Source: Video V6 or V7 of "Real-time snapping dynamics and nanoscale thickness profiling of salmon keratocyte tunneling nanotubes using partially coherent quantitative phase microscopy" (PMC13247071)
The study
The authors use label-free quantitative phase microscopy with a partially coherent 532 nm source to measure the height and follow the behaviour of tunneling nanotubes (TNTs), thin elongated membrane connections bridging keratocytes, the migrating skin epithelial cells of Atlantic salmon.

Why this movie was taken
It is one of a set of time-lapse recordings of TNTs between live, unlabelled cells that had migrated from scales onto a silicon wafer (cultured at 12 °C; 60x/1.2 NA water objective). Single panel. Each frame is a phase map reconstructed from five phase-shifted interferograms. Colour is optical phase delay, 0 (dark blue) to 9 rad (dark red), which rises with thickness and refractive index. Abrupt colour jumps in thick cell regions can be phase-wrapping artefacts. Printed clock 00:00 to 00:18 over 19 frames, probably min:s, about 1 s per frame; the text gives 600 ms per five-image set. Scale bar 30 µm.

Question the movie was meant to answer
How do the form and phase (height) of a TNT behave over the recording?

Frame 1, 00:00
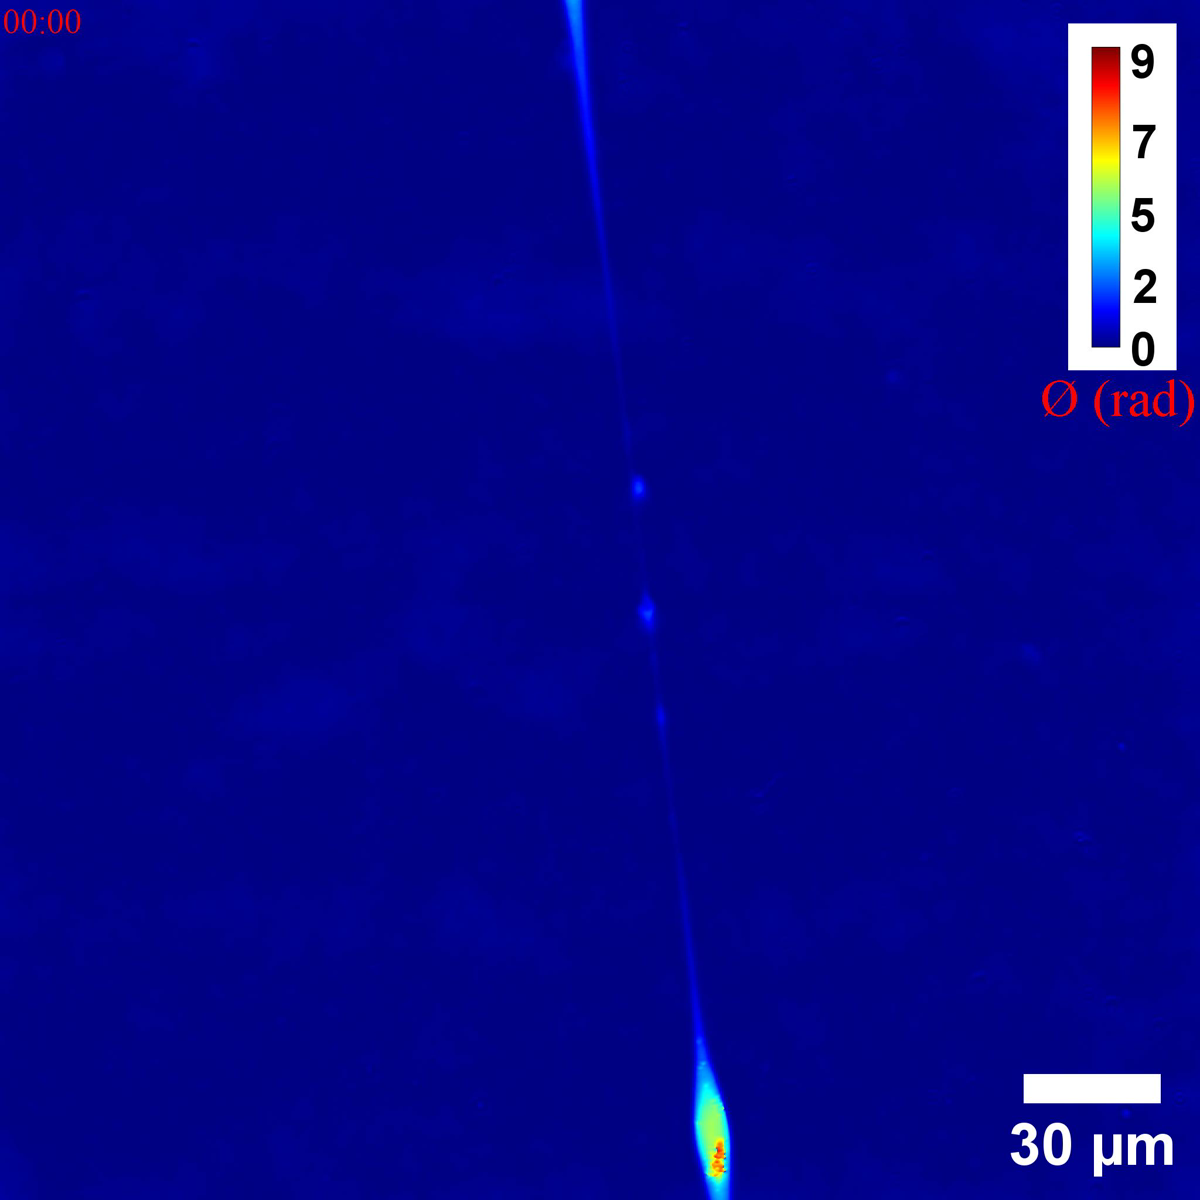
Two salmon keratocytes, or the stretched remains of their contact, are probably joined here by a tunneling nanotube, a membrane tube drawn out over more than 200 µm. Keratocytes crawl by actin-driven lamellipodia, and cells that touch and then migrate apart can pull such a tether between them. In other cell types these tubes contain F-actin, sometimes microtubules, and can carry vesicles or organelles between cells. Nothing is labelled here: phase delay reports thickness and refractive index together, so the recording tests whether the tube's shape and material content change over seconds.

At the start, the tube is nearly straight, which suggests it is under tension. At one end it broadens gradually into a spindle-shaped body about 8 µm wide, which narrows again beyond its core, and it thickens toward the opposite edge, where any partner cell lies out of view. The spindle's body reads about 4–5 rad and its denser core about 7 rad, with speckled jumps that may be phase wrapping; it is probably a cell body drawn out along the tether's axis. The mid-tube is barely above background, yet three swellings 20–30 µm apart hold more material. They could be cargo, pooled cytoplasm or membrane beading; only their movement or persistence can help separate these. Open-ended continuity between the cells cannot be judged from phase.

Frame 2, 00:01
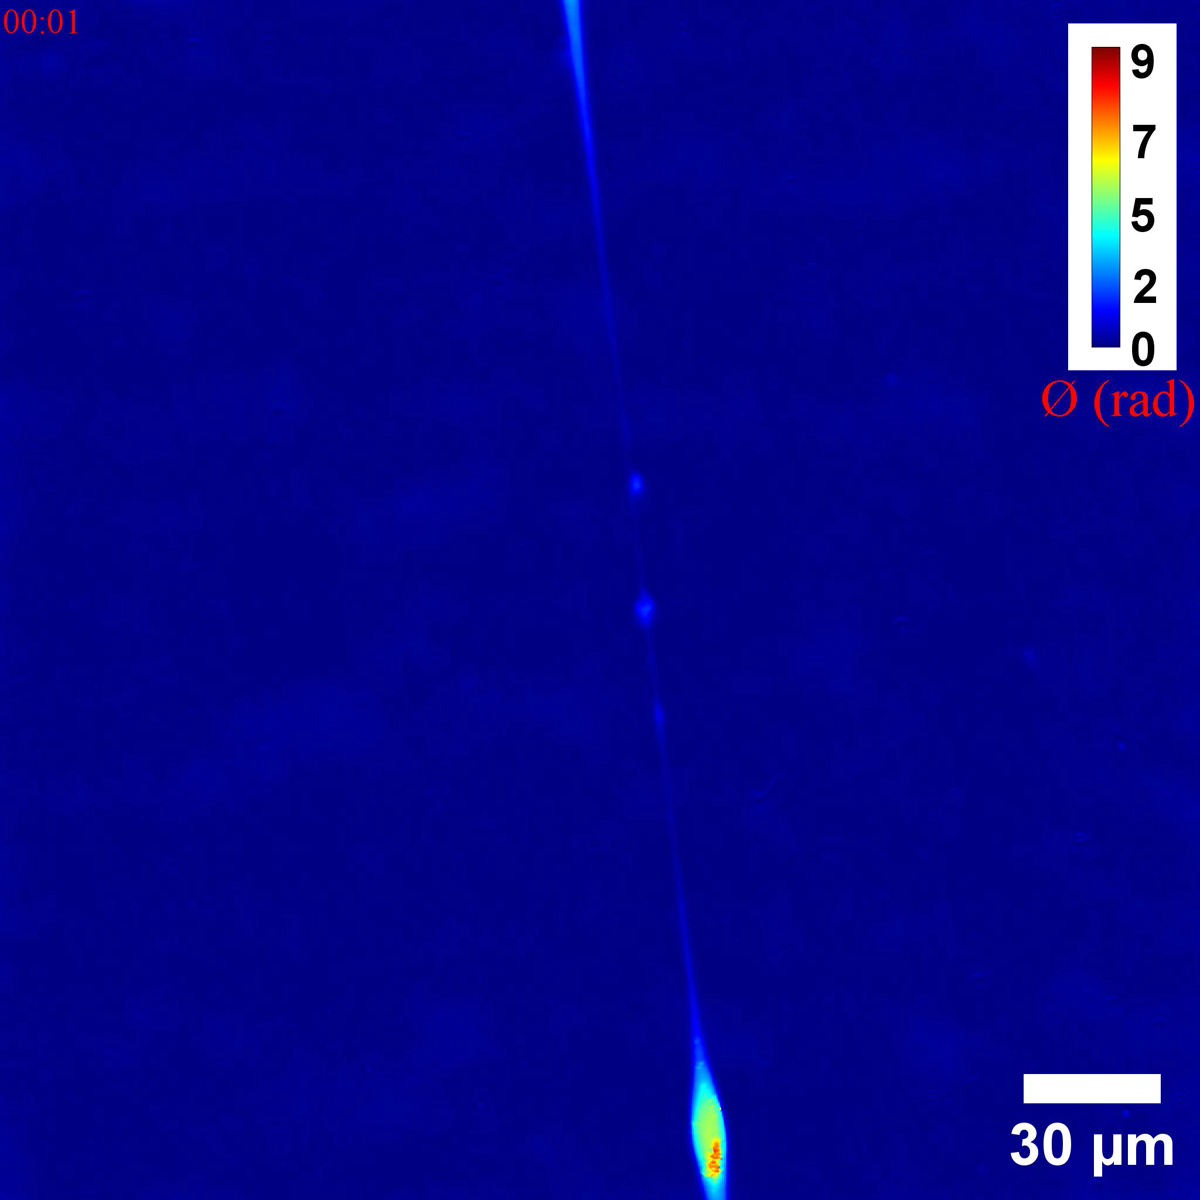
The tether and its spindle-shaped body swing sideways together by roughly half a micrometre, without visible bending, as expected of a taut tube that is free of the wafer along much of its length. Faint specks in the background stay put, so stage drift is less likely, although specks on the optics would also stay fixed. Pull from an attached cell out of view or flow in the medium could move it this way; one interval cannot tell them apart.

The three swellings persist in the same order and with similar spacing, which argues against fleeting noise. They may also have slipped up to about 1 µm along the tube, away from the spindle, whose own small bumps show no matching lengthwise shift. That could be early transport or slight stretching of the tube, but it is near the limit of measurement. The spindle's phase stays near 5 rad, so no bulk movement of material is evident; its speckled core changes pattern in a way that wrapping could explain.

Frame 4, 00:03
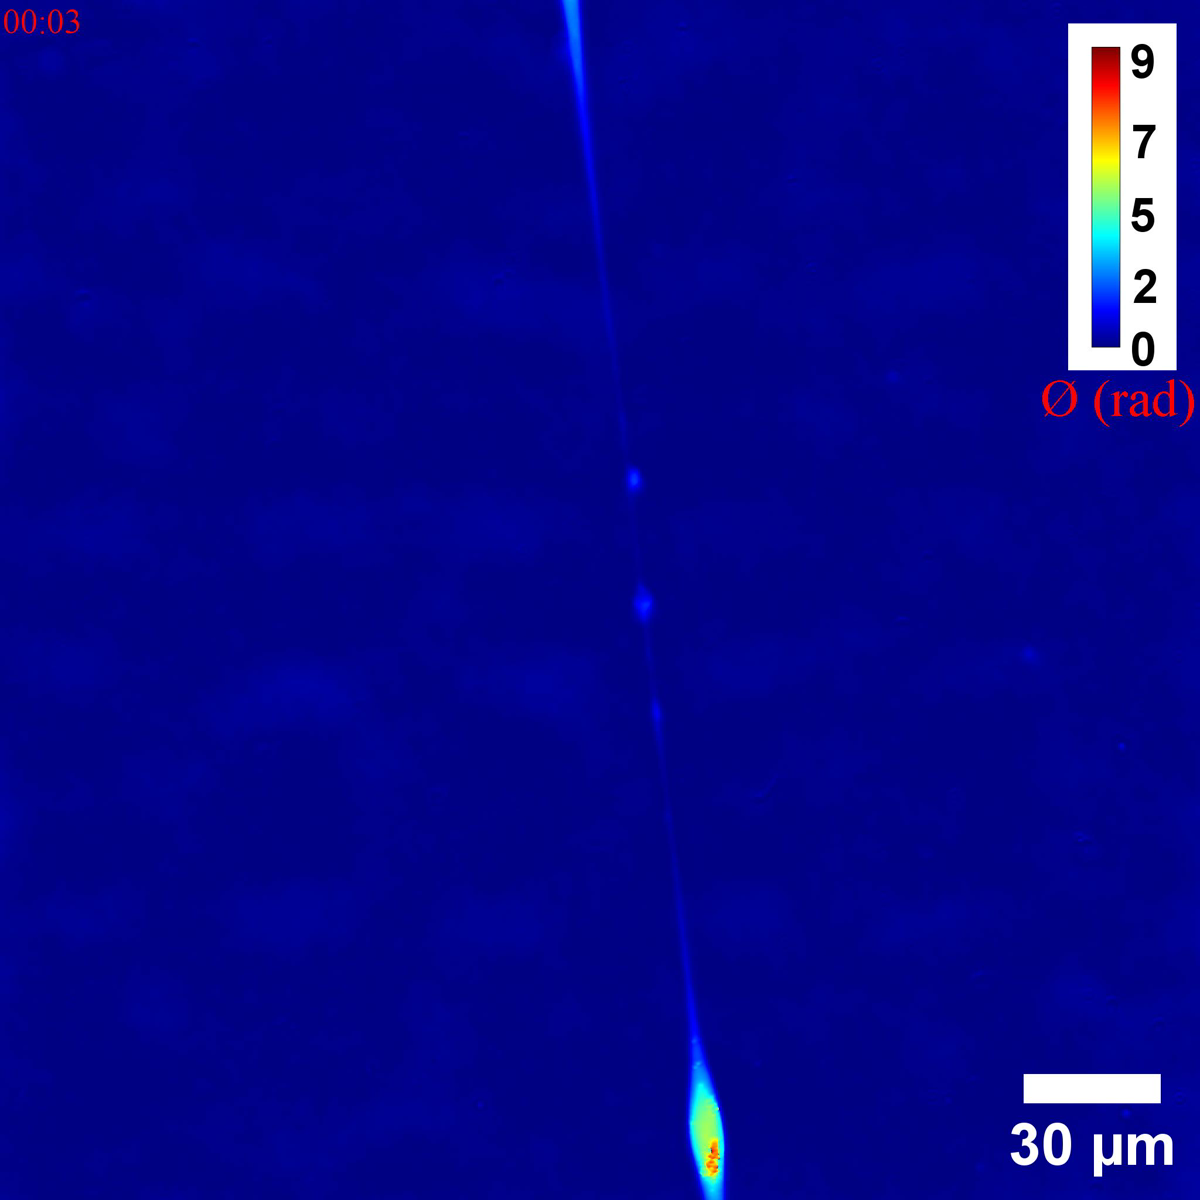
The tether is probably still being drawn or slid lengthwise, as its three swellings have moved about another 1 µm away from the spindle in roughly two seconds, with their order and spacing kept within measurement error. The repeat in the same direction makes real movement likelier than noise. Motors carrying separate cargoes would usually change the spacing, so the shared shift favours swellings that ride with the tube's membrane or cytoskeleton. At about 0.5 µm/s, it is also within the crawling speed known for fish keratocytes, so an unseen partner cell pulling on the tube is plausible.

The spindle shows no matching lengthwise shift but has moved sideways again by about half a micrometre, while the tube near the opposite edge barely moves. This suggests the tether is pivoting about a steadier far end. The tube stays straight, so tension is probably maintained. The spindle's phase is otherwise steady, with no sign of bulk transfer.

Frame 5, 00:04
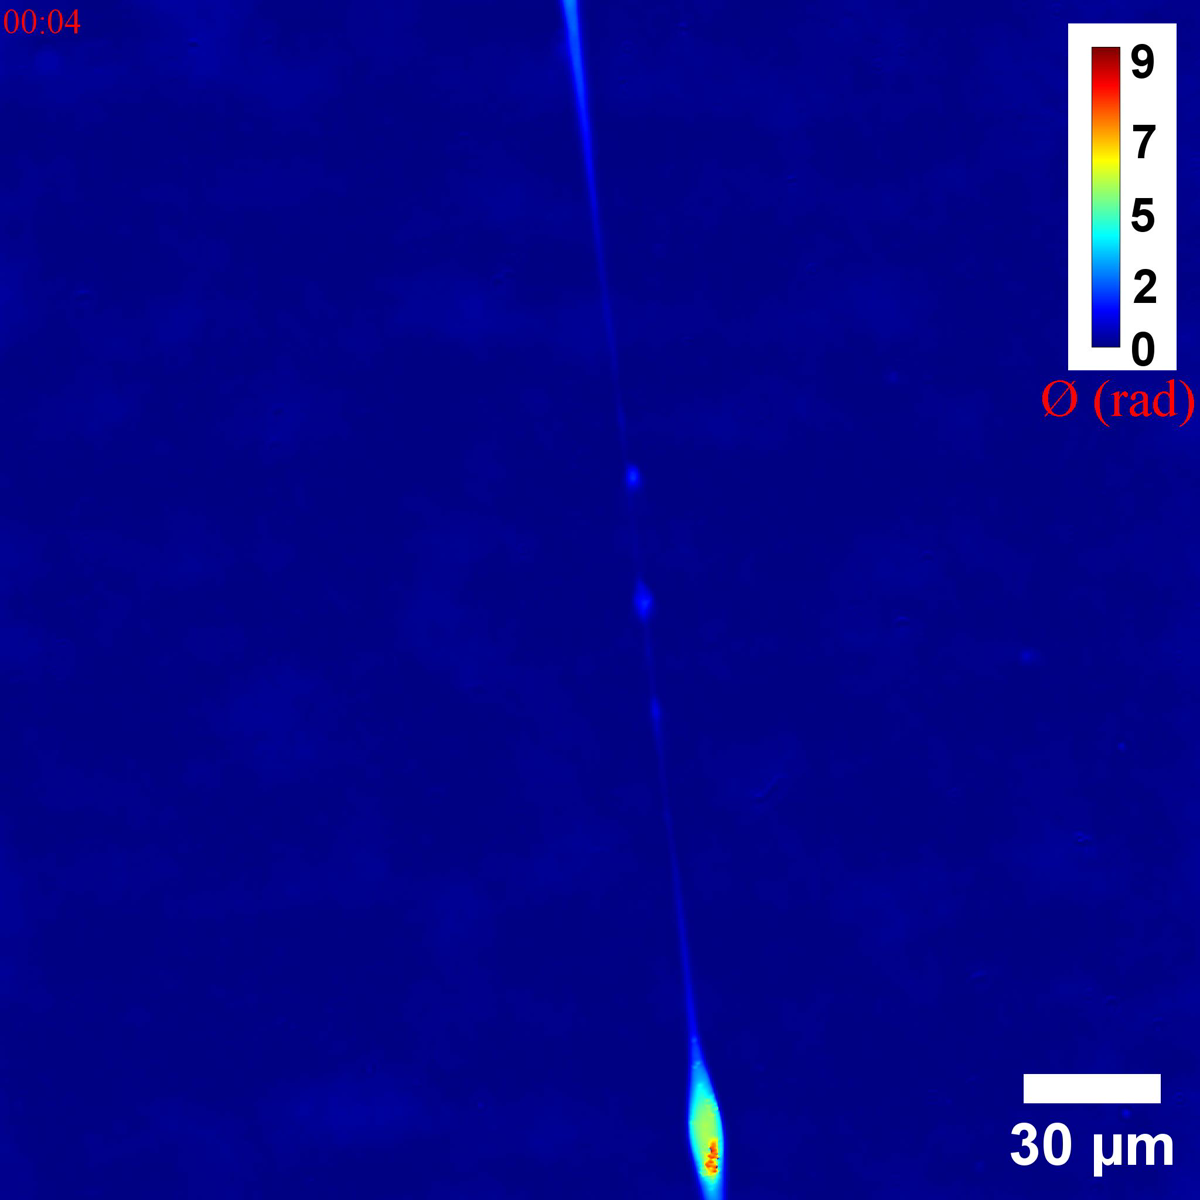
The tether probably keeps sliding lengthwise. Its two larger swellings have moved a further half micrometre or so away from the spindle in about a second, close to the earlier pace. The faintest swelling, nearest the spindle, shifts the same way but perhaps less, a difference too small to show stretching or separate cargo movement. Slow, shared drift in one direction still fits material carried with the tube's membrane or cytoskeleton, possibly under pull from an unseen cell, better than independent motor-driven cargoes.

The spindle swings sideways again, but only by about 0.2 µm, so the pivoting may be easing. Its paired surface bumps hold their place along the axis, while the small bump farther up the neck may have edged toward the tube. If real, that would suggest the neck is being drawn into the tether, though one such step is near the detection limit. The spindle's phase is otherwise steady, and the background's faint patches fluctuate enough that small phase changes in the thin mid-tube cannot be read as height changes.

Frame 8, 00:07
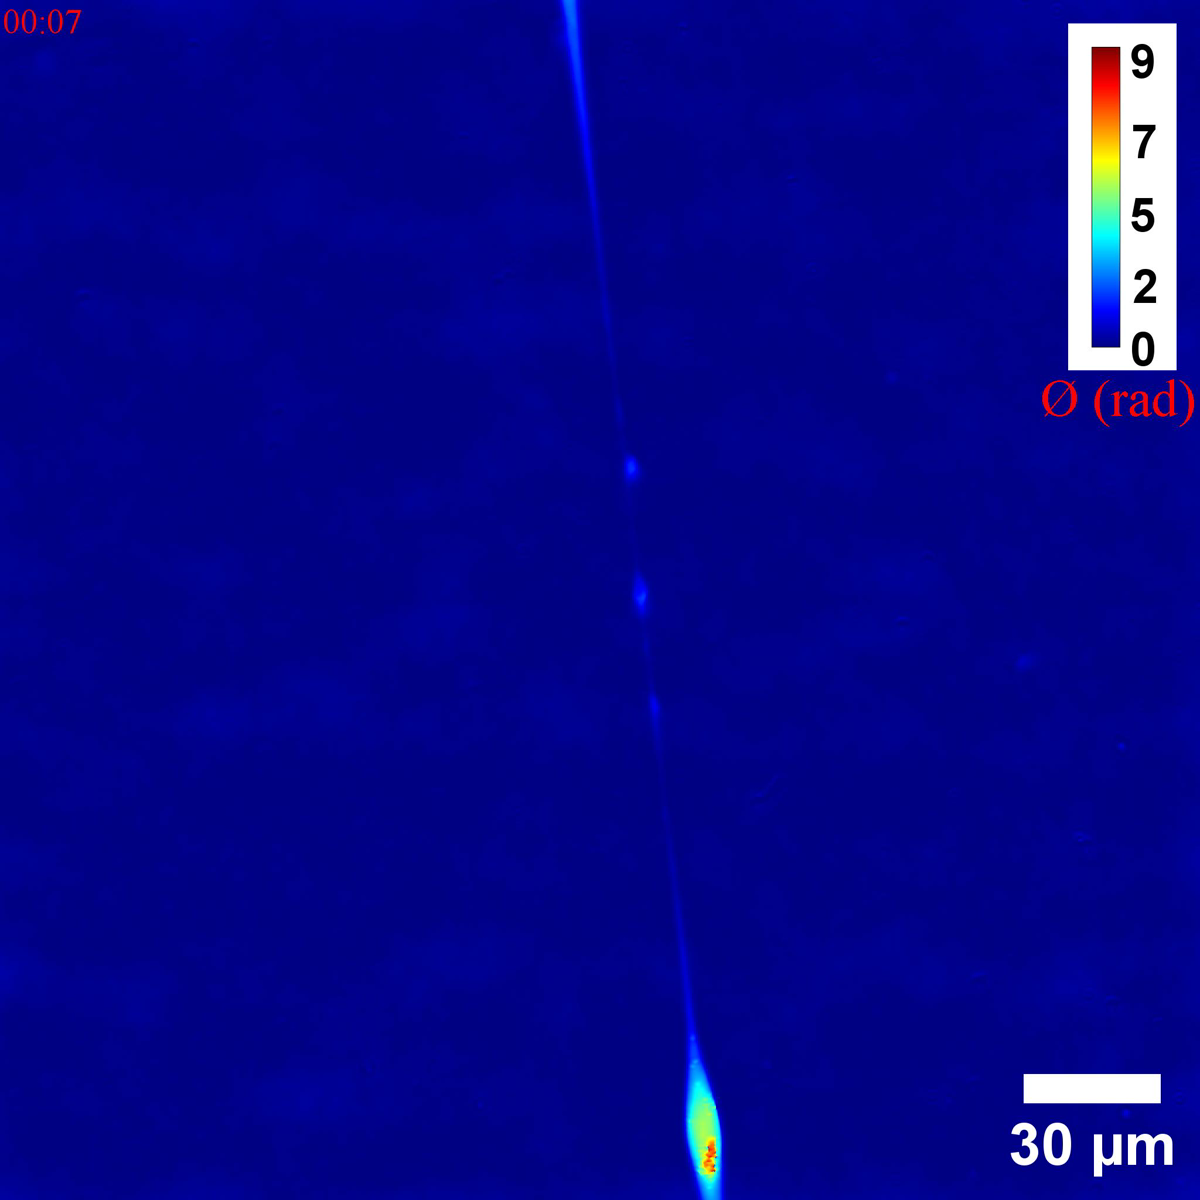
The tether is probably stretching, or being drawn from the spindle end, while its material keeps moving away from the spindle. Over three seconds the farthest swelling advances by about 2 µm, the middle one by about 1.3 µm and the faint one closest to the spindle by about 1 µm, so the clearest widening is now between the middle and farthest swellings, by about 0.7 µm. Shift that grows with distance from the spindle fits a tube under pull from an unseen partner cell, although separate cargoes moving at different speeds could do the same. The extra length could come from thinning or from membrane fed in by the spindle; the tube's weak phase cannot show which.

The spindle follows only slightly, by roughly 0.2 µm toward the tube, and swings about half a micrometre sideways. Its body and core shift together, so it is being carried as a unit, with phase otherwise steady. The neck bump shows no clear separation from the paired bumps, which weakens my earlier suggestion that the neck was being drawn into the tether.

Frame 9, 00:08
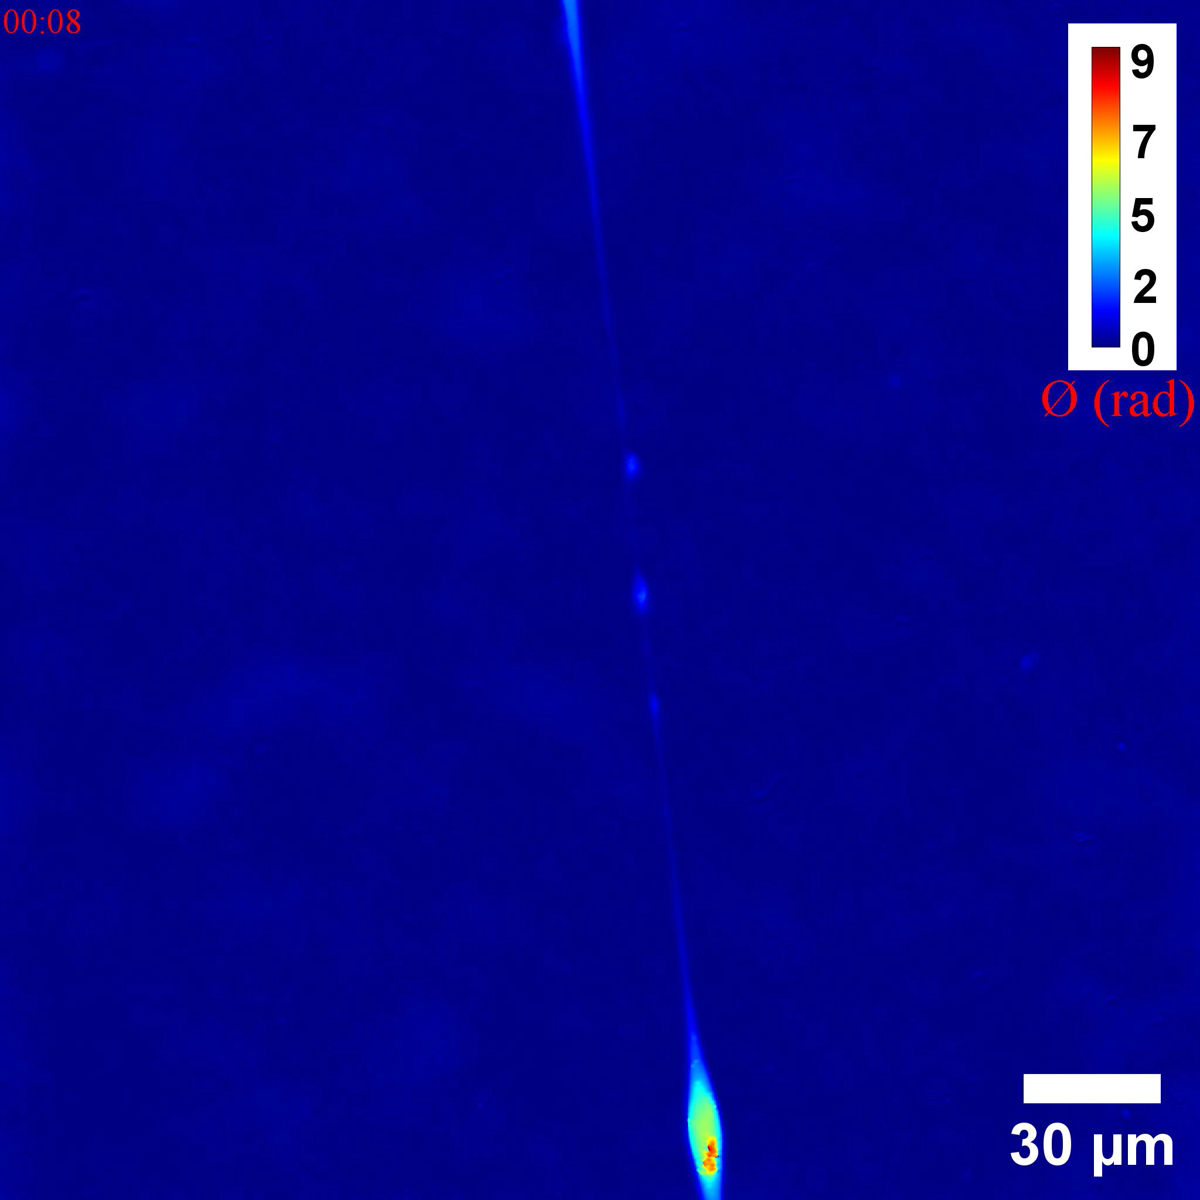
The tether keeps sliding away from the spindle at close to its earlier pace. The far swelling advances by about 0.6 µm in this second and the other two by about 0.3–0.4 µm, so the pull has probably not let up. The far swelling again gains on the middle one by a few tenths of a micrometre, which continues the stretching seen over the last few seconds, although one step this small is near the limit of measurement.

The sideways swing now reverses: the spindle, its bumps and the tube as far as the opposite edge all move back by roughly 0.2–0.4 µm, while fixed specks stay put. A tether that swings out and then back as one straight line is probably still taut and hanging free of the wafer, nudged by flow in the medium or by an attached cell shifting its pull; the movie cannot tell these apart. The spindle's main body stays near 4–5 rad, and the changed core pattern could be phase wrapping, giving no evidence of bulk transfer. Broad background patches fluctuate too much to read height changes in the thin mid-tube.

